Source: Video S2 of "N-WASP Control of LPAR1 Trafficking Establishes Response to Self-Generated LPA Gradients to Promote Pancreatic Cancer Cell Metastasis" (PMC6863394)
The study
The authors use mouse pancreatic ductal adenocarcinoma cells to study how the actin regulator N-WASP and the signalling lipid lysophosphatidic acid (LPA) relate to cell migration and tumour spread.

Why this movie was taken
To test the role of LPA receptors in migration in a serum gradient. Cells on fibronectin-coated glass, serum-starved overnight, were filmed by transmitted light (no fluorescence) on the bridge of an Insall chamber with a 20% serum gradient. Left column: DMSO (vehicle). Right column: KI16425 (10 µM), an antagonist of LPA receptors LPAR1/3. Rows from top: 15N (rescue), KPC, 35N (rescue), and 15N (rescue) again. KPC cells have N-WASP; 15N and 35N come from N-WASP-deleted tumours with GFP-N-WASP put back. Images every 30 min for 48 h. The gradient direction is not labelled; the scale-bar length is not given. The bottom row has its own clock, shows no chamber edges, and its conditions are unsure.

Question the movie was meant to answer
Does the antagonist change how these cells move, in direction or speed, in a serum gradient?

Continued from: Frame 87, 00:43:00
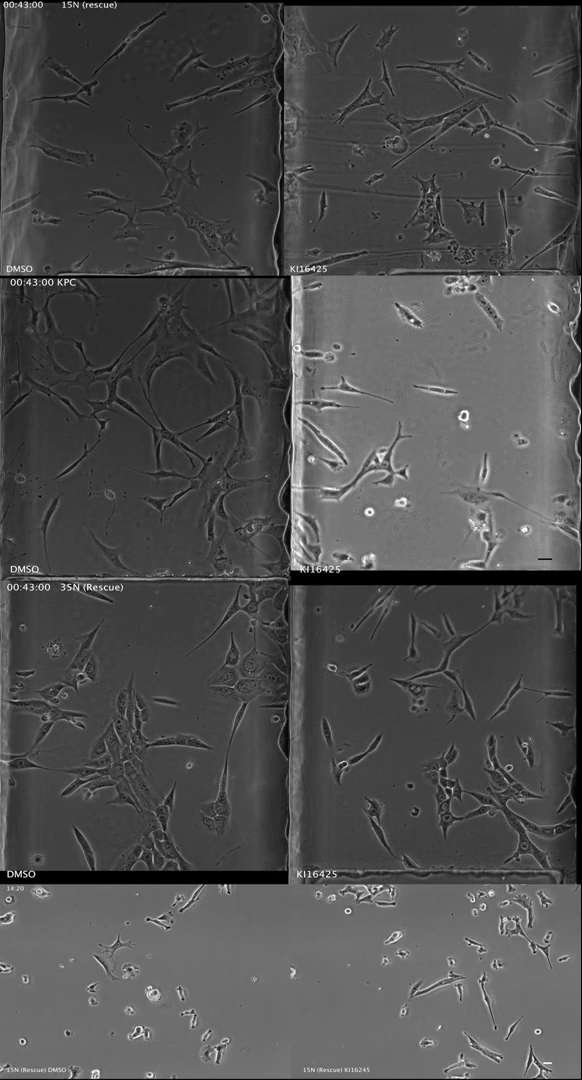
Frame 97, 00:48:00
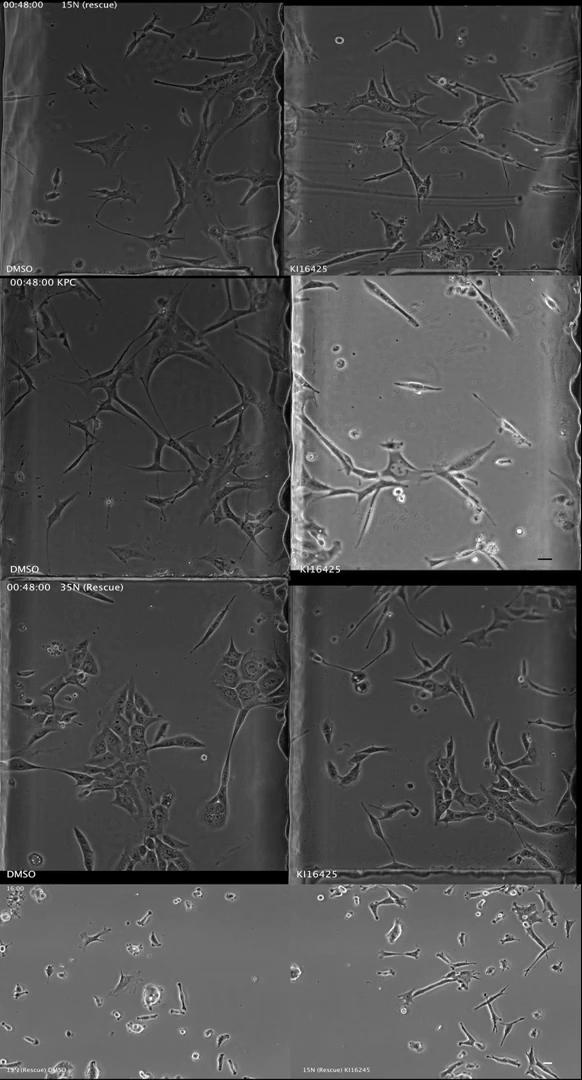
KPC cells under antagonist end by joining into a temporary network, so the sparse, separate appearance is not fixed by LPAR1/3 blockade. The branched cell and the broad cell across the bridge meet through an intermediate cell by 45.5 h and remain joined end to end at 48 h. Protrusions probably stabilise on contact, much as in the vehicle network. The spindle that crawled onto the bridge edge keeps its tail tip beside the broad cell until 44.5 h; the tip lets go by 45 h and the strand is drawn in toward the edge, a rear held for about four and a half hours and then released.

The mid-bridge round cell respreads by 44.5 h without clear daughters, so loss of adhesion explains it better than mitosis. A long strand connects it to the horizontal spindle at 45.5 h and has gone by 46.5 h; the cell then reshapes and pulls down from a thin tail. Another round cell is a doublet by 43.5 h and spreads, probably after division.

Vehicle 15N cells become denser toward one bridge edge, the one favoured by vehicle KPC cells earlier, whereas antagonist-treated 15N cells stay spread across the bridge. Cells already on the bridge move toward that edge in the last five hours, so entry or division alone cannot explain the crowding. It is consistent with a serum-directed heading, but the gradient is unlabelled. Vehicle KPC and 35N groups persist.

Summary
These pancreatic cancer cells crawl by pushing out an actin-driven front, gripping fibronectin, and contracting and releasing the rear. Each step can fail separately. Starting sparse and partly rounded (0 h), most cells spread and elongated by 11 h in the upper three rows. KPC cells under antagonist kept dividing: one daughter of the pair seen at 0 h crawled to a bridge edge, slid back, rounded by 13 h and was itself a pair by 13.5 h. They also polarised and travelled, but in differing directions, and some reversed (36–40 h). Rear release varied, from tails held for hours (8–11 h, 40–44.5 h) to one lost within 30 minutes (36–36.5 h). An upper spindle failed at the front instead, collapsing toward its anchored tail at 40.5–41 h. Protrusions competed too, as in the three-pointed cell that lost an arm by 26.5 h. Vehicle KPC cells joined end to end around a cell-free space, taking shape at 26–30 h and still present at 48 h, and travelled about three times less by the last 12 h than in the first 12 h. Vehicle 35N cells stayed clustered, while vehicle 15N cells became denser toward one bridge edge by 48 h.

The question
The movie answers this partly. Blocking LPAR1/3 does not abolish protrusion, polarity, crawling or division (KPC, 2–48 h). Speed shows no consistent change: antagonist-treated cells travel farther than vehicle in KPC, mainly because the vehicle network slows, but less far in 15N, and about equally little in 35N. Direction is the better candidate. Moves along the presumed gradient axis favour one bridge edge by more than two to one in vehicle KPC, and clearly in vehicle 15N after 43 h, when cells crowd that edge. Antagonist-treated KPC cells do not share that bias, and in antagonist-treated 15N it is weak; 35N is too immobile to judge. This fits loss of LPA-guided chemotaxis with crawling preserved, as Ki16425 does in melanoma cells in a serum gradient (PMC4196730), and it also blocks migration toward LPA in human pancreatic cancer lines (PMC5374612). The bias is small, from one chamber per condition, and the unlabelled gradient and unequal starting densities limit it. Replicate cell tracks are needed. The bottom row, whose clock ends at 16:00, cannot be compared directly.

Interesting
1. Vehicle 35N cells form a large, cobblestone-like cluster by 48 h. Their antagonist-treated counterparts also gather into compact groups late on, but keep more isolated spindles. LPA signalling could influence cohesion, but vehicle cells began more clustered. Confidence is low. Match seeding, stain E-cadherin and vimentin, and repeat with LPAR1 or LPAR3 knockout.

2. KPC cells under antagonist sometimes retain long tails for hours, and one apparently left a strand behind around 14 h. Strong adhesion or weak Rho–myosin contraction could be responsible. The variability is clear, but a drug effect is not. Measure tail lifetimes in both treatments, image paxillin and myosin, and vary fibronectin density.

3. KPC cells connect end to end in both treatments, around a cell-free space in vehicle and in a temporary network under antagonist by 45.5 h. The vehicle cells slow as their network closes, and their shift toward one edge fades. Contact may stabilise protrusions and override gradient cues. I am fairly sure of the arrangement and the slowing, but not of the cause. Track cells at several densities and without a gradient, and disrupt cadherins.

